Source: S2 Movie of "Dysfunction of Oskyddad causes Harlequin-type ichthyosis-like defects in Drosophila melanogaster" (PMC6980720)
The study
The authors disrupt osy, which codes for a half-type ABC transporter, by mutation or RNAi in Drosophila melanogaster, and examine the larval and wing cuticle, including how it handles water and dyes.

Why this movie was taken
It is one of a pair filming freshly hatched osyΔMiM18 larvae (4 bp insertion, frame shift and early stop codon), one without oil and one with. By its caption and file order this is the one under halocarbon oil, which keeps the animals from the air. Eggs from an overnight lay were dechorionated with 50% bleach for 3 min and left to develop into larvae. Single panel, apparently transmitted light, no fluorescent marker; no printed clock or scale bar. The caption says filming stopped after 100 min; the frame interval is not given. Unsure: the caption says agar plate, while the paper's table says oil tests were done on glass; oil cannot be confirmed from the frames.

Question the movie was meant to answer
How do the shape, movement and survival of newly hatched osy mutant larvae change over time when they are covered with oil?

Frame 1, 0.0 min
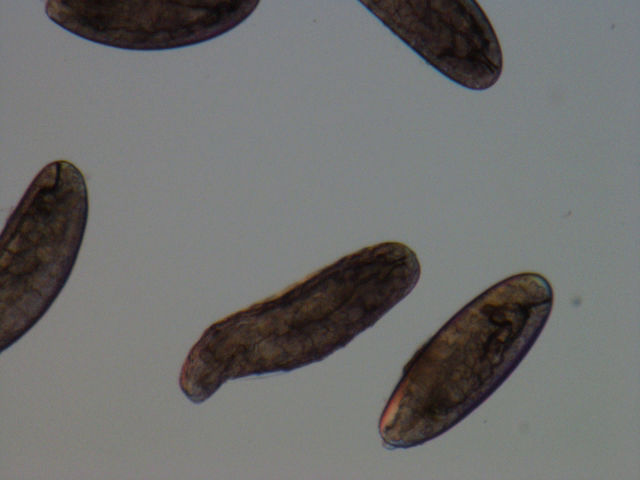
The system is a newly hatched *osy* mutant larva, a soft tube whose cuticle encloses hemolymph, gut, fat body, muscle and air-filled tracheae. Body-wall muscles work against the pressurised hemolymph, so both shape and crawling depend on holding water. In insects generally, lipids in and on the outermost cuticle form the main barrier to evaporation, and in other work *osy* mutants lose water rapidly and die (PMC7423992). Osy is a half-transporter that must pair with another half to work. Covering larvae with halocarbon oil should block evaporation, so comparison with the uncovered animals tests whether drying drives any collapse. Oil can also restrict breathing, so stillness alone would not mean death from water loss.

One larva has broken out of the taut egg outline: its body is elongated, bent near the narrower end, probably the head, and its flanks are uneven. A thin film bridges the bend, so it may not be fully clear of its vitelline membrane. The unevenness could be muscle contraction, folded cuticle, clinging membrane or early water loss, which a single frame cannot separate. It is still plump, with dark branching lines inside that are probably gas-filled tracheae. The neighbours keep smooth, taut oval outlines, as expected for late embryos still within the vitelline membrane after bleach removed the chorion. Dark internal structures suggest they are near hatching. Movement and survival cannot yet be judged.

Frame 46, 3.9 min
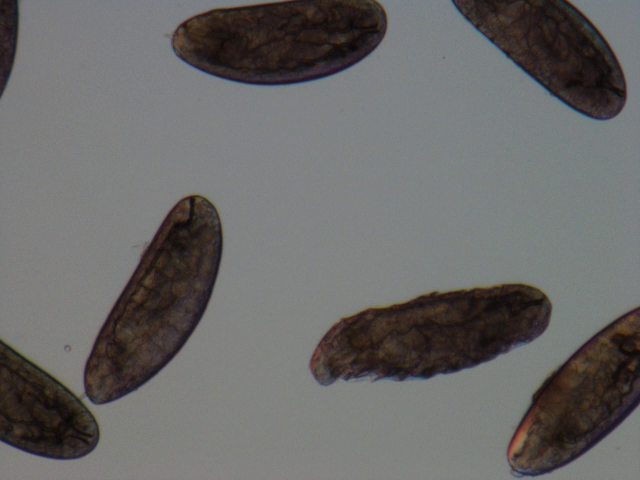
The exposed larva is alive and its body-wall muscles are working: the probable head end extends into a narrow snout, draws back blunt, then extends again, while the trunk bends and straightens. Such cycles need squeezed hemolymph to push the relaxed segments outward, so the animal still holds enough fluid for its hydrostatic skeleton. Yet it hardly advances relative to its neighbours, since all animals drift together.

The flank folds deepen by the end, but they had largely smoothed out midway, which fits contraction better than steady water loss; early drying remains possible. The clear film that bridged the bend at the start later lifts off near the rear, and when the body shortens at 2.1 and 3.1 min the tail is smoothly rounded while a ragged fringe crowns the head. The larva is therefore probably still partly wrapped in a torn, loose vitelline membrane, and these may be hatching efforts.

The neighbours keep taut outlines and have not hatched, so they say nothing yet about the exposed cuticle.

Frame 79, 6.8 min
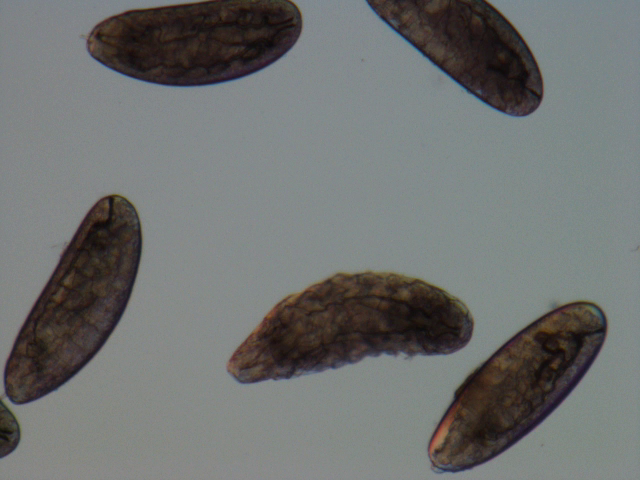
The larva's neuromuscular system is still strong: it curls into a tight C by 4.3 min, straightens within half a minute, pushes out a thin snout at 5.9 min, pulls it in while bending to the opposite side by 6.4 min, and extends again. Such side-to-side sweeps probably come from longitudinal muscles shortening on one flank while the other is stretched, with hemolymph carrying the force forward. Folds bunch on the inside of each bend and largely smooth out on extension, and the extended length is not visibly reduced, so there is no clear sign of collapse. By the end, though, both flanks are wrinkled.

The tail hardly moves relative to the neighbours, so this is head-sweeping without crawling, perhaps because the body gets little traction. Paired dark tracheal trunks converging on the tail support my head-tail assignment.

A thin film again bridges the bend as the body curls. Free curling rules out a tight wrap, but not a loose membrane sleeve around the rear. The neighbours remain unhatched.

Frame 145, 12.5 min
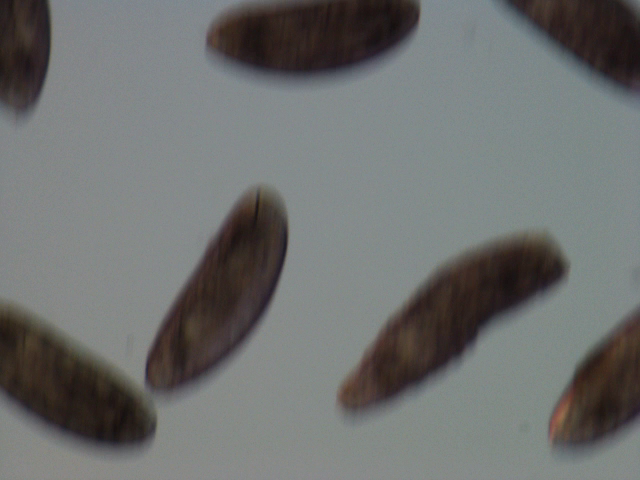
The larva is probably still hatching, using its body-wall muscles to work against the vitelline membrane. It first hooks the head under, and a clear film then shows behind the tail. As the body straightens and elongates, this film stands off the rear as a creased, transparent sheet, and by 11.5 min it is a crumpled tuft at the tail while the body curls into a deep C toward the opposite side. The film trails behind the ends of the tracheal trunks, so it lies outside the cuticle, as a loose membrane sleeve would. By 12.0 min little of it trails, so the tail has probably backed into it again rather than shed it.

Strong bending and a full extended length argue against a collapsing hydrostatic skeleton. The tail now swings too, turning the body without clear forward crawling.

At the end the larva is straight again, but whole-field motion blur hides the state of the membrane and how folded the flanks are. The neighbours remain enclosed, with no hatching visible.

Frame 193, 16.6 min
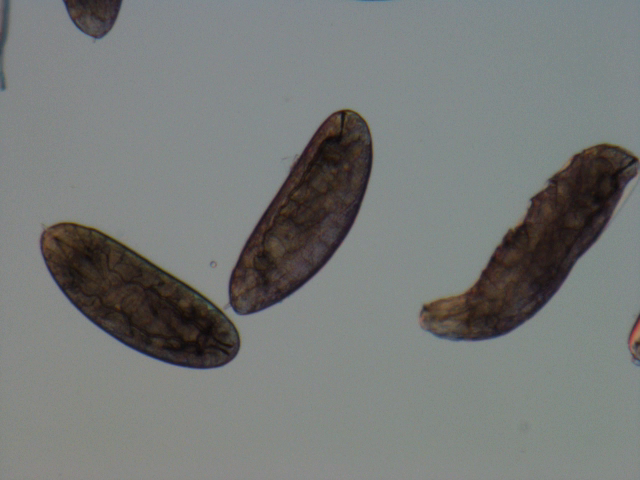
The larva is still alternating whole-body contraction with extension, so its nerves, muscles and hydrostatic skeleton still work together. It shortens by roughly a third at 13.9 min with the head tucked, re-extends into a thin snout, then shortens again and hooks the head under before opening out into an S. Shortening a fluid-filled tube makes it stouter, and the body does thicken each time, then regain its length, so no collapse is evident.

The membrane question left open by the blur is partly answered: a creased transparent film still clings beside the tail at the end, so shedding is probably incomplete. The tail swings but makes no clear net progress.

Sharp folds line one flank at the end, yet that flank was much smoother at 14.5 min. Their reversal favours muscle contraction over fixed shrinkage, though slight water loss could make the cuticle fold more easily. The neighbours visible throughout stay taut and unhatched.

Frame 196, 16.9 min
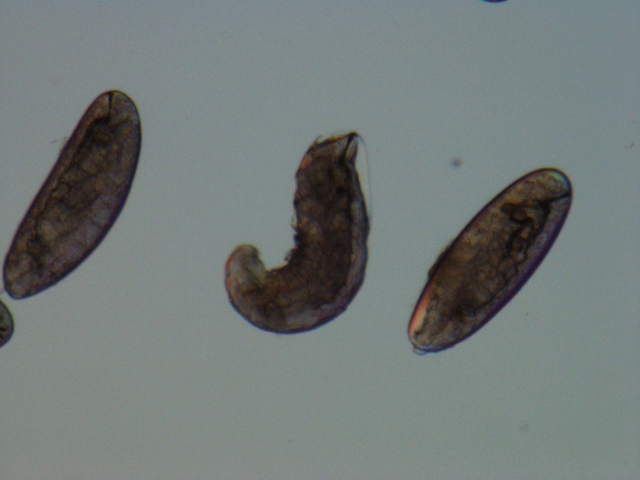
The larva's body-wall muscles still act in quick alternation: it straightens at 16.8 min, then folds the head under into a deep J by 16.9 min, with the trunk still plump. Flank muscles probably shorten on the inside of the bend, stretching the outside and crowding the cuticle into folds on the concave side. The tail also swings relative to the neighbours, but the large shift shared by all animals is not crawling.

As the tail turns, fine projections fan out around it at 16.8 min, and small spiky points line the inner bend afterwards. These may be cuticular hairs and denticles, crumpled membrane, or both. A thin film still bridges from the tail tip along the flank, so membrane remnants probably persist.

Neighbours remain unhatched; the one fully back in view is the smooth-walled embryo that lay beside the larva at the start, with gas-filled tracheae and the same clear gap inside one end, so its body does not quite fill the membrane and has not visibly shifted.

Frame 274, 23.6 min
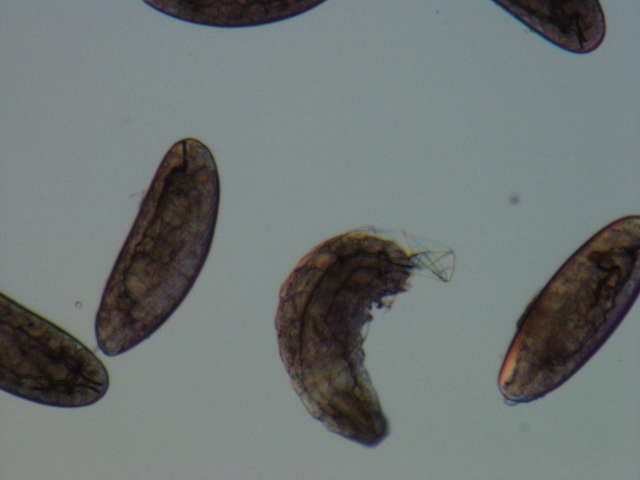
The larva keeps working against its membrane, and its neuromuscular system and hydrostatic skeleton still drive full cycles: it extends from a J to nearly straight by 19.1 min, curls into a deep C, re-extends, becomes short and stout with the head apparently tucked under, then bows the opposite way. Regaining nearly full length at 21.4 min argues against collapse.

It also seems to roll about its long axis: paired tracheal trunks come into clear view at 21.4 and 22.5 min. Spiky points, probably ventral denticles, line the concave edge at 16.9, 20.3 and 23.6 min, so some bends I called side-to-side were probably ventral curls seen after rolling.

The film bridging tail and flank has become mostly a creased tuft behind the tail, so shedding is probably advancing but incomplete.

The cuticle stays finely wrinkled even when extended and along the final outer bend, which contraction explains less well; slack from slight water loss or clinging membrane is possible. The neighbours have not hatched, though one's internal outline briefly dents at 22.5 min, perhaps an embryonic contraction.

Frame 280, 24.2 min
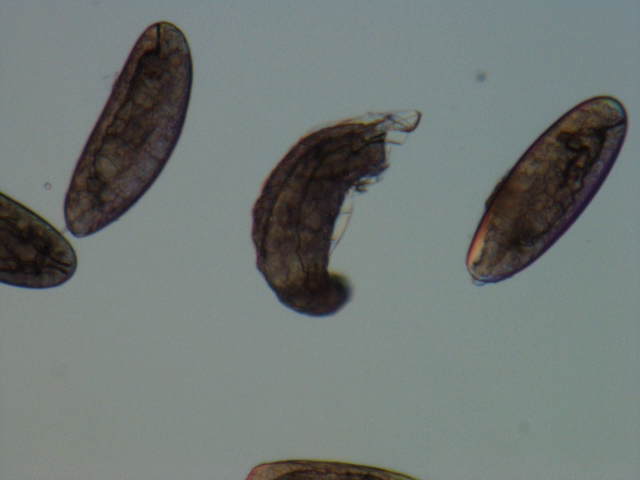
The larva completes another strong stroke in about half a minute: its body-wall muscles let it extend from a C to nearly straight by 23.8 min, then pull the head under into a tight hook by 24.2 min, where the head leaves the focal plane. The hydrostatic skeleton therefore still transmits force, and the tracheal trunks stay dark along the trunk, so they are probably still gas-filled.

As the head hooks, a clear film stands off the concave flank like a bowstring while the tail tuft folds over. Shedding is thus less advanced than I said, and some "denticles" on that edge were probably crumpled membrane.

The extended body is rough along its flank and creased lengthwise near the head, but the outer bend by the tail looks smoother once it curls. The surface slack is thus at least partly taken up by stretch; clinging membrane or mild water loss could both contribute. The neighbours remain taut and unhatched.

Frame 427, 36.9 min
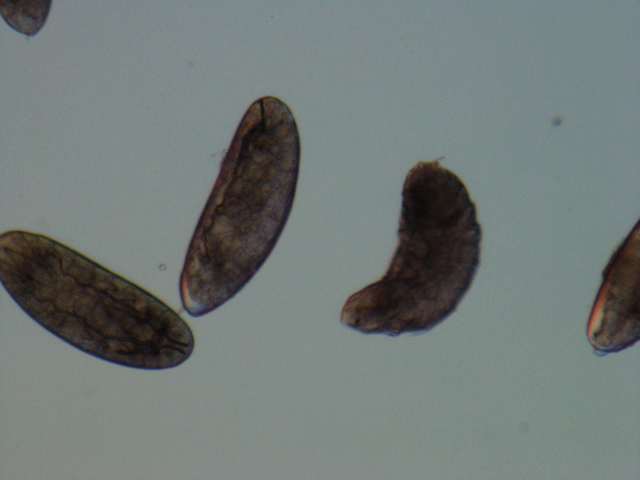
The larva is still alternating strong contraction and extension about 37 min into filming, so under the presumed oil its muscles and hydrostatic skeleton continue to work. It extends to about a quarter beyond the neighbours' length at 26.3 min, shortens by about a third and re-extends several times, and ends short, stout and dark. The final darkening probably reflects contraction, which thickens the tissue light must cross, rather than collapse. The paired tracheal trunks look dark to the tail at 32.6 min, so they are probably gas-filled.

The rear appears to slide in and out of its torn membrane. An empty film trails behind the tail at 26.3 min; by 28.1 min the tail is smooth, rounded and filled to its edge, with the dark tracheal ends running up to it, while a tuft of film shows at the head end. By 31 min the film stands off the tail again. Backing into the sleeve would explain both the smooth tail and the fringe at the head, so the larva is not yet free.

The flank stays rough, without progressive shrinkage. In the nearest unhatched neighbour, clear gaps open at one end and then the other between 36.0 and 36.9 min while its internal pattern shifts, so its embryo is probably moving inside the membrane.

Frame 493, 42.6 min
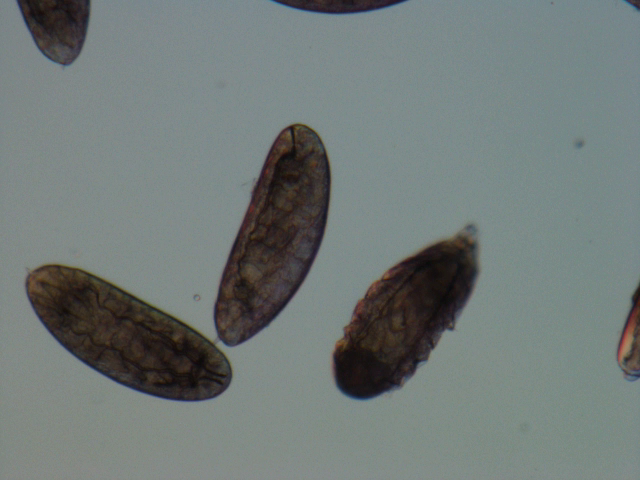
The larva's segmental muscles complete further full cycles: from the short, stout state it extends through an S to nearly straight by 38.8 min, contracts to a short, dark form at 39.3 min, is long again from 39.8 to 40.7 min, folds into a J, bows by 41.6 min, then shortens by roughly a quarter with its head apparently tucked under. Regaining a length greater than the neighbours' shows that the hydrostatic skeleton still works, with no collapse.

The dense patch lay at the tail end before and is now at the head end. It probably marks wherever the body folds over itself or bunches, rather than failing tissue. Regular notches on both flanks are deepest in this contraction, fitting segmental crowding of cuticle, although roughness during extension leaves slight slack or clinging membrane possible. Paired tracheal ends lie beside the clear tuft at 38.8 and 40.7 min, marking the tail.

The nearest neighbour's end gap closes by about 37.7 min, and at 41.9 to 42.0 min one flank of its embryo dents inward, opening a clear gap that is almost closed by 42.4 min. Such brief, moving gaps fit embryonic muscle contractions inside an intact membrane. No neighbour has hatched.

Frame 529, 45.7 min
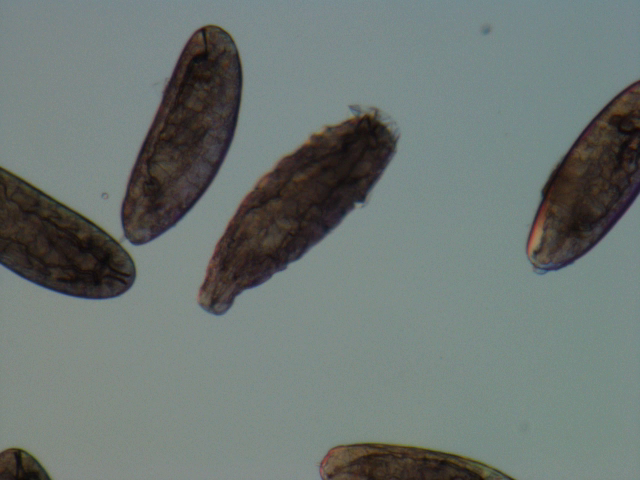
The larva's segmental muscles run two more strokes in three minutes, so its hydrostatic skeleton still works under the presumed oil. From its stout state it lengthens by about a third within half a minute, folds into a deep C, opens out, shortens with its head apparently tucked under at 44.7 min, then extends a narrow snout. Lengthwise creases behind the snout probably form as circumferential muscles narrow these segments and gather the cuticle.

The outer bend is fairly smooth at 43.6 min, but the flanks are rough again while extended at 45.7 min. Such rapid reversal argues against fixed shrinkage, though mild slack remains possible.

The body has slowly moved headward: its centre now lies about half an extended body length closer to the nearest neighbour than at the start. Newly hatched wild-type larvae on agarose pass one crawling wave in about 1.4 s (PMC3616270), too fast for this movie to resolve, so I cannot say whether peristalsis or head-sweeping did it; drift of loosely held animals may contribute.

No obvious tuft shows at the tail from 43.1 to 44.7 min, when the tail is smooth and rounded and a fringe appears at the head instead, as when the body backs into its membrane sleeve. The tail becomes ragged again afterwards. The neighbours remain unhatched.

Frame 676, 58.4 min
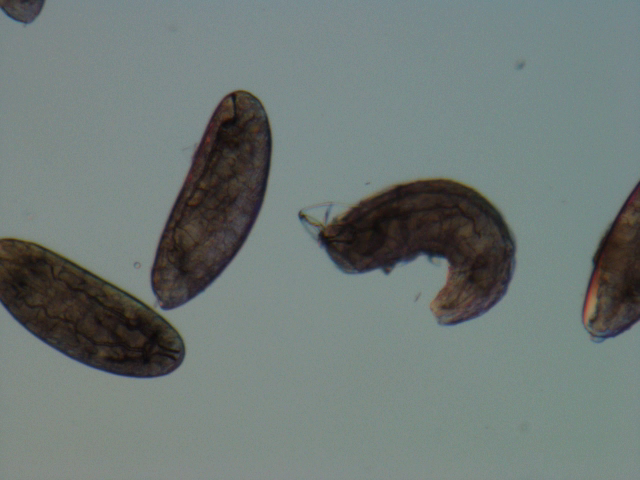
The larva uses its body-wall muscles to turn itself around. It opens into a shallow bow by 47.8 min, curls into a deep C, then over about ten minutes and many strokes swings step by step, so that the tail, traced by its paired tracheal trunks, ends about 120° from its starting direction and beside the nearest neighbour. The centre of the body also ends about a third of an extended body length farther from that neighbour, giving back much of the earlier headward gain. Turning by curling and rolling fits this better than steady forward crawling, though single crawling waves are too fast to see here.

The trunk stays plump, and its outer bend is fairly smooth at 56.3 and 58.4 min, so the roughness at 45.7 min was not fixed shrinkage. Nearly an hour in, the hydrostatic skeleton still works. The head darkens at 54.2 min but looks normal afterwards, fitting tucking.

A clear film tents from the tail at 58.4 min, so a membrane remnant probably persists, hidden when the rear fills it. Spikes on the inner bend at 56.3 min may be denticles or crumpled membrane. In the nearest neighbour, clear gaps open and close briefly near 46.2, 52.4 and 56 to 57 min, so its embryo keeps twitching; no visible neighbour has hatched.

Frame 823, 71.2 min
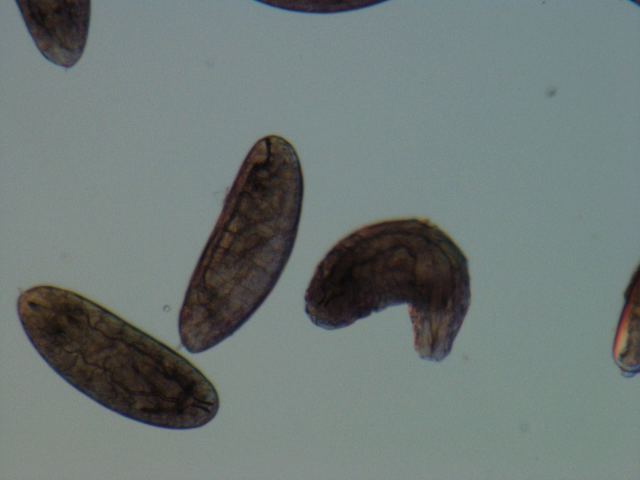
The larva's body-wall muscles and hydrostatic skeleton still work past 70 min, with no lasting collapse. From a C it curls its head to the opposite side by 60.6 min and straightens by 62.7 min to about 1.2 times its neighbours' length. It then cycles rapidly, shortening by about a third at 64.4 min, stretching out fully at 65.7 min, shortening again at 66.3 min and re-extending, before it ends bent, short and stout. The tail pivots and rocks but gains little ground.

The clear film at the tail looks like a loose sleeve, standing off both sides and reaching along one flank at 66.9 and 69.1 min. This is probably vitelline membrane around the rear, and it may waste some of the crawling effort. It cannot be seen behind the tail from 62.7 to 64.8 min and again near 70 to 71.2 min, when the tail is smooth and rounded; at 64.0 min a flap of film shows at the head end instead. The rear has probably backed into the sleeve each time.

The flanks are smoother at 62.7 min but rough at 64.8 min, again reversible, though membrane and slight slack cannot be separated. The nearest neighbour's embryo becomes much more active: after a bout near 61.5 min, gaps open and close along its flank almost continuously from about 65.5 min. Embryonic muscles are probably working harder as hatching nears, but no visible neighbour has hatched.

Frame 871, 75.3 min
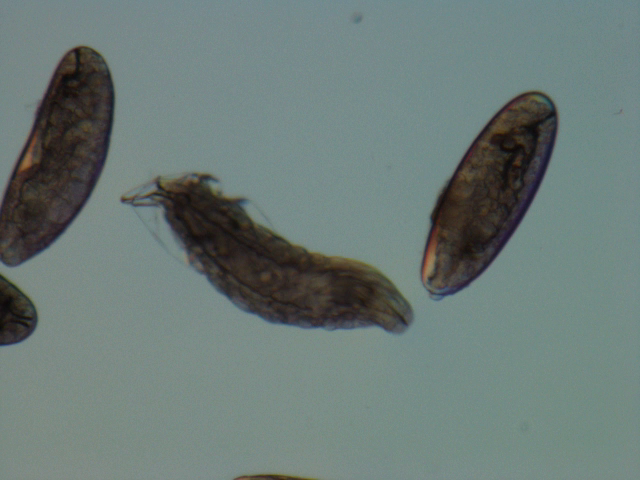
The larva's body-wall muscles make fuller strokes, with length changes between frames about a third larger than in the previous ten minutes, and its hydrostatic skeleton still transmits them. From the stout C it bows to the opposite side by 71.9 min, opens into an S, curls again by 73.2 min, extends almost straight by 73.9 min to about 1.3 times its neighbours' length, among its longest extensions so far, curls to the same side, then re-extends with a narrow snout. Regaining this length after 70 min argues against collapse.

The tail is drawn away from the nearest neighbour by roughly a quarter of a body length, a modest net gain, probably through curl-and-stretch. Clear film and fine strands trail behind the tail and reach partway along a flank, where they seem anchored at 73.9 min. Each stroke probably pulls on this membrane remnant without freeing it. The dark paired points inside it could be the posterior spiracles.

The flanks stay crinkled, with spiky fringes near the tail, so slight cuticle slack remains possible. A bright sliver comes and goes along the nearest neighbour's flank, probably as its now active embryo moves inside the membrane; no visible neighbour has hatched.

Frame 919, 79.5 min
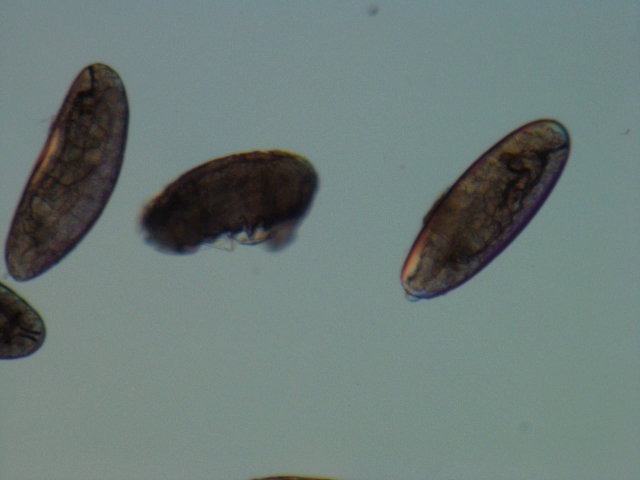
The larva still drives strong whole-body strokes at nearly 80 min, so its muscles, nerves and hydrostatic skeleton keep working together. From full length it shortens and tucks its head under, bends into a J, straightens to a long taper by 77.4 min, curls into a deep C, pushes out a snout, then folds into a compact arch with both ends out of focus. The final form is only about 60% of its greatest extended length, but the same larva was long less than half a minute earlier, so this is probably contraction and curling, not collapse.

The outer bend becomes fairly smooth in that arch, again showing that roughness is reversible. The tracheal trunks and fine branches remain dark through 78.8 min, so they are probably still gas-filled. Clear membrane still clings, and the body swings back toward the nearest neighbour, losing the ground it had just gained.

In the nearest neighbour, the bright gap moves from flank to one end at 76.0 min and then back. This strengthens the idea that its embryo shifts inside the intact membrane; no visible neighbour hatches.

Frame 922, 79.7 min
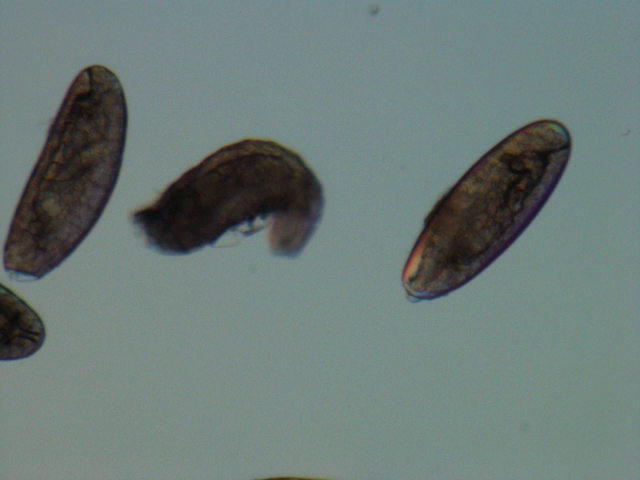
The larva's body-wall muscles release the compact arch within about ten seconds, and hemolymph pressure probably pushes the tucked front segments back out. The trunk humps up and the probable head reappears as a longer, paler, still blurred lobe. Such fast recovery confirms that the short form at 79.5 min was contraction, with the hydrostatic skeleton still working.

A dark line now follows the outer bend and is probably a dorsal tracheal trunk, making this a ventral curl. A dark, spiky point rises at the opposite end, perhaps the posterior spiracles with their hairs. Clear film still spans the concave side, so the membrane remnant has not come free.

In the nearest neighbour, the bright gap vanishes from the flank as one end turns blunt, with a clear space inside a thin film. The embryo has probably contracted away from that end, displacing fluid within the membrane. This supports movement over an optical effect; no hatching is visible.

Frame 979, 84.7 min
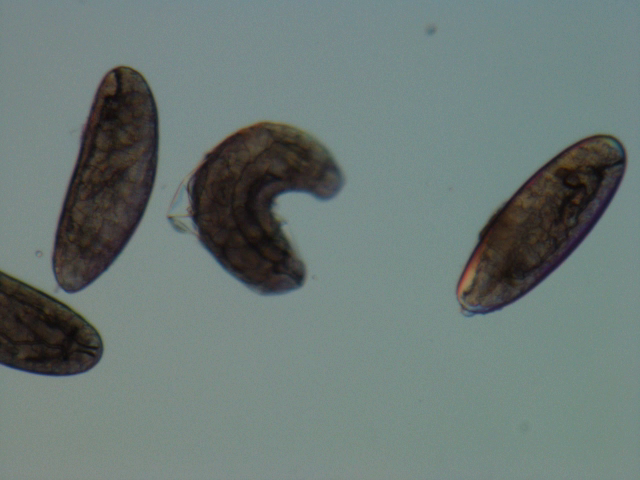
The larva keeps making strong strokes past 84 min, so its muscles and hydrostatic skeleton still work, with no collapse. It opens from a U to full length by 81.4 min, bends into a J, then probably rears its front segments toward the lens: at 83.0 min that end becomes a round, nearly opaque disc, as expected if light crosses the body lengthwise. Some earlier head darkening may have been rearing rather than tucking.

The membrane sleeve stands off the tail at 81.4 and 82.3 min, then is drawn out behind it. By 84.7 min the tail has swung under the body and its tip looks bare, while the film tents from the outer flank. The tail may have slipped free, but rolling or film pressed flat could look the same. The trunk is plump and its outer bend fairly smooth.

In the nearest neighbour, the bright gap appears on the upper flank, then mid-flank, then at the opposite end before vanishing, fitting an embryo squirming within its membrane. No visible neighbour hatches.

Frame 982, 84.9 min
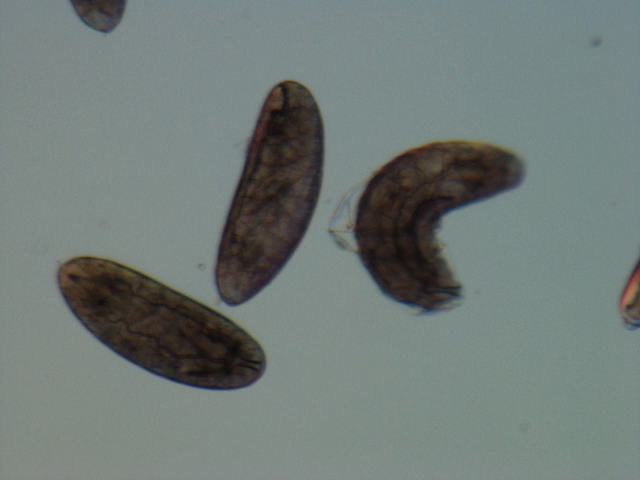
The larva partly releases its curl within about ten seconds: muscles on the concave side probably relax while hemolymph pressure pushes the front segments outward, opening the tight U into a wider C with a longer, tapered head end. The trunk stays plump and its outer bend fairly smooth, so the hydrostatic skeleton is still holding. The large shift shared by all the animals is not crawling.

The tail tip looks blunt and frayed, with dark parallel lines running into fine points, probably tracheal ends at the posterior spiracles. A thin clear edge of film projects around this tip as the curl opens, while the film on the outer flank keeps its tented shape. The tail has therefore probably not slipped free; the membrane still caps it and also clings to the trunk.

One neighbour now fully in view is still enclosed. Its wavy, dark tracheal trunks are probably gas-filled and folded to fit inside the membrane, and a dark mark at the opposite end is probably mouthparts. Its interior barely changes, however, unlike the restless embryo nearest the larva.

